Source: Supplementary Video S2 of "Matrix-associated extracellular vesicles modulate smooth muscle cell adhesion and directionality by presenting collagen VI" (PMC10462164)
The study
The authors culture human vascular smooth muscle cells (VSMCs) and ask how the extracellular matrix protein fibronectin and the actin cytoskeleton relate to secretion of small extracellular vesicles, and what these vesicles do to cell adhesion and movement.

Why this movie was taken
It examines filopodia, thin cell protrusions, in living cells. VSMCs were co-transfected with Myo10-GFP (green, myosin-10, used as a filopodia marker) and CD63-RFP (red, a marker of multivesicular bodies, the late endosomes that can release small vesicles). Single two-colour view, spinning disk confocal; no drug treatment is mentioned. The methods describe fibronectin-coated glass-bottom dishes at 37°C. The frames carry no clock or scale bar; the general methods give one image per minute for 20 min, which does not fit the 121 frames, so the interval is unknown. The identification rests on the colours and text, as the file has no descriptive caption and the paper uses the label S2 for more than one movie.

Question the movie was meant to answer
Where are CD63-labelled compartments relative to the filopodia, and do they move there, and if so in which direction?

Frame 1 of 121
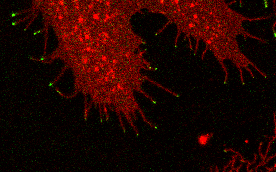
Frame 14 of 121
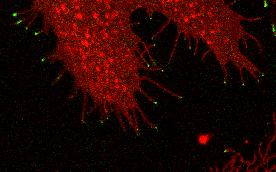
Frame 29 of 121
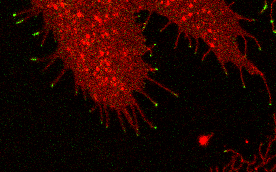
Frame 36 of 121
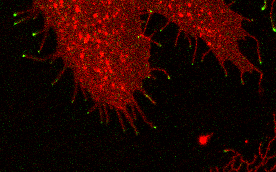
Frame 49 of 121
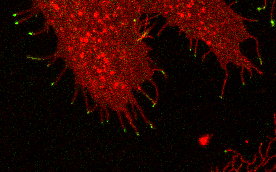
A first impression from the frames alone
Free filopodia seem to curl mostly in one rotational sense on both lobes. Followed from base to tip, most clearly bent free filopodia turn clockwise as displayed. Leftward ones on the far flank curl up, rightward ones on the gap-facing flank curl down, and downward ones on the smaller lobe curl toward the larger lobe. Drift, flow or attraction to a neighbour would bend them toward a common direction or target, not by the same turn on opposite flanks. Established knowledge: filopodial actin bundles can rotate and accumulate twist, and chiral turning is known in neuronal growth-cone filopodia. Inference: axial rotation of the bundle against the substrate, perhaps motor-driven, could bias curling here and feed the folding described in the notes. Exceptions exist: the bridging filopodium and some cleft processes bend the other way or have uncertain origin, and the front filopodium bends the other way near 79. The impression is unblinded, and the displayed handedness depends on whether the image is mirrored.

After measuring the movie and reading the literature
Strongly bent filopodia mostly curl one way
In this one muscle cell, 15 of 19 sharply bent protrusions that could be traced curled clockwise on screen, although those at the front of the main lobe leaned the other way and the cause was not tested.

What is untested comes first. One cell in one movie was counted. No second Myo10 cell, no cell without Myo10-GFP and no 3D view exists in these files, and the camera may mirror the image. The one dynamic prediction that could be tested, a net sweep of tips in one sense, was negative (30 against 26 tracks).

What is seen: most filopodia are nearly straight and a minority form hooks and loops. Of 19 tracks bent beyond 45 degrees in at least two frames, 15 turned clockwise from base to tip. Frame counts agree: 115 to 27 above 45 degrees and 59 to 10 above 60. Sustained peaks above 60 degrees were 12 to 1, but above 45 degrees only 15 to 7, not significant. Mirroring the images reversed the sign and other settings kept it. Crops randomly mirrored and scored by eye gave 17 to 3; ten unclear panels were unscored, and adding the tracer's sign for them gives 21 to 8.

The sense is shared by the two flanks of the main lobe and the outer side of the smaller lobe. The smaller lobe's inner side rests largely on one filopodium. The front of the main lobe is reversed, 7 to 17. Merged into sites, the count is 11 against 3, borderline. Earlier, looser traces, some running into noise, gave weak bias and none in the distal part of filopodia, so the result depends partly on the tightened tracer.

Stage drift is negligible, and bases do not drift to one side. A common pull is not excluded: deflections lean weakly down-left (p about 0.09), but far-flank bends go mostly up or left.

The explanation I favour, narrowly, is twist of the actin core. Filopodia of other cells spin and coil with a handedness bias that depends on myosin V and X, and right-screw rotation of growth-cone filopodia accompanies clockwise neurite turning. Chance among a few bent filopodia is almost as likely.

The source paper's passages and Figure 2F, which shows this experiment, concern MVB transport to tips and do not mention curling; the supplementary legends read do not either. What would be new is only the planar curl count in a smooth muscle cell, a new case of a known kind.

Decisive tests: signed curvature across many cells with known camera orientation, 3D imaging of shaft rotation, and loss of Myo10 or myosin V.

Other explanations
1. Chance in one cell with few bent filopodia (about 38%). For: 11 against 3 sites, five sites dominate, peaks >45 deg 15:7, reversed front, tracer tightened after a weak result. Against: sign-flip by track p=0.005-0.008, masked scoring 17:3.

2. Common drift, flow or attraction (about 9%). For: deflections have a weak common direction (R=0.35, p about 0.09, down-left; 12 left, 7 right; 12 down, 7 up). Against: far-flank bends go mostly up or left while gap-flank bends go down; stage drift at most 0.5 px. Medium flow itself was not measured.

3. Cell edge moving sideways past anchored tips, including chiral cortical flow (about 8%). For: chiral actin swirling exists in other cells; tip anchoring is plausible but untested. Against: base drift has no net side (23 of 50, p=0.95) and no significant correlation with curl (rho 0.21, p=0.15).

4. Tracing artefact (about 5%). For: the looser tracers had errors and weak bias; many >45 deg runs last one frame. Against: mirror test, other settings, masked scoring.

5. Buckling on retraction with an anchored tip: may make the bends but predicts no sense. |bend| rises with length within tracks (median rho 0.39), which does not favour simple shortening.

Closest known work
Nearest, PMC8960877 (passages opened): filopodia of several cell types rotate, buckle and coil by twist of the actin shaft; mostly CCW seen from the tip; slowed by Myo Va, Vb or X depletion. Same: bent, buckling filopodia, a handedness bias, myosin X. Different: 3D tip rotation and coiling, other cell types.

PMC5736583 (passages opened): growth-cone filopodia with right-screw rotation, tied to clockwise neurite turning on flat substrate, with signed curvature of neurites. Different: neurons and Dictyostelium; not curvature of single filopodia.

PMC9922260 (passages opened): chiral actin tilt and swirling in the cell body, not filopodia.

PMC5346999 (opened): no match for the helical terms searched; not used.

Left as new: only a planar signed-curl count for filopodia of one smooth muscle cell. Searches listed no such report, over open-access titles and abstracts only.

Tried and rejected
Looser tracers gave weaker or non-significant bias in strong bends; the first masked panel showed traces running past tips into noise and was not scored. Tightening after that is a forking path, only partly offset by the mirror test, other settings and masked scoring. Distal versus proximal curl with the earlier tracer: distal no bias (35:32, p=0.72), proximal CW (44:23, p=0.0004), so part of that bias may sit near the base; not repeated with the tight tracer. Net tip sweep: none. Base or tip lateral drift: none. Repetition in other movies: not testable.

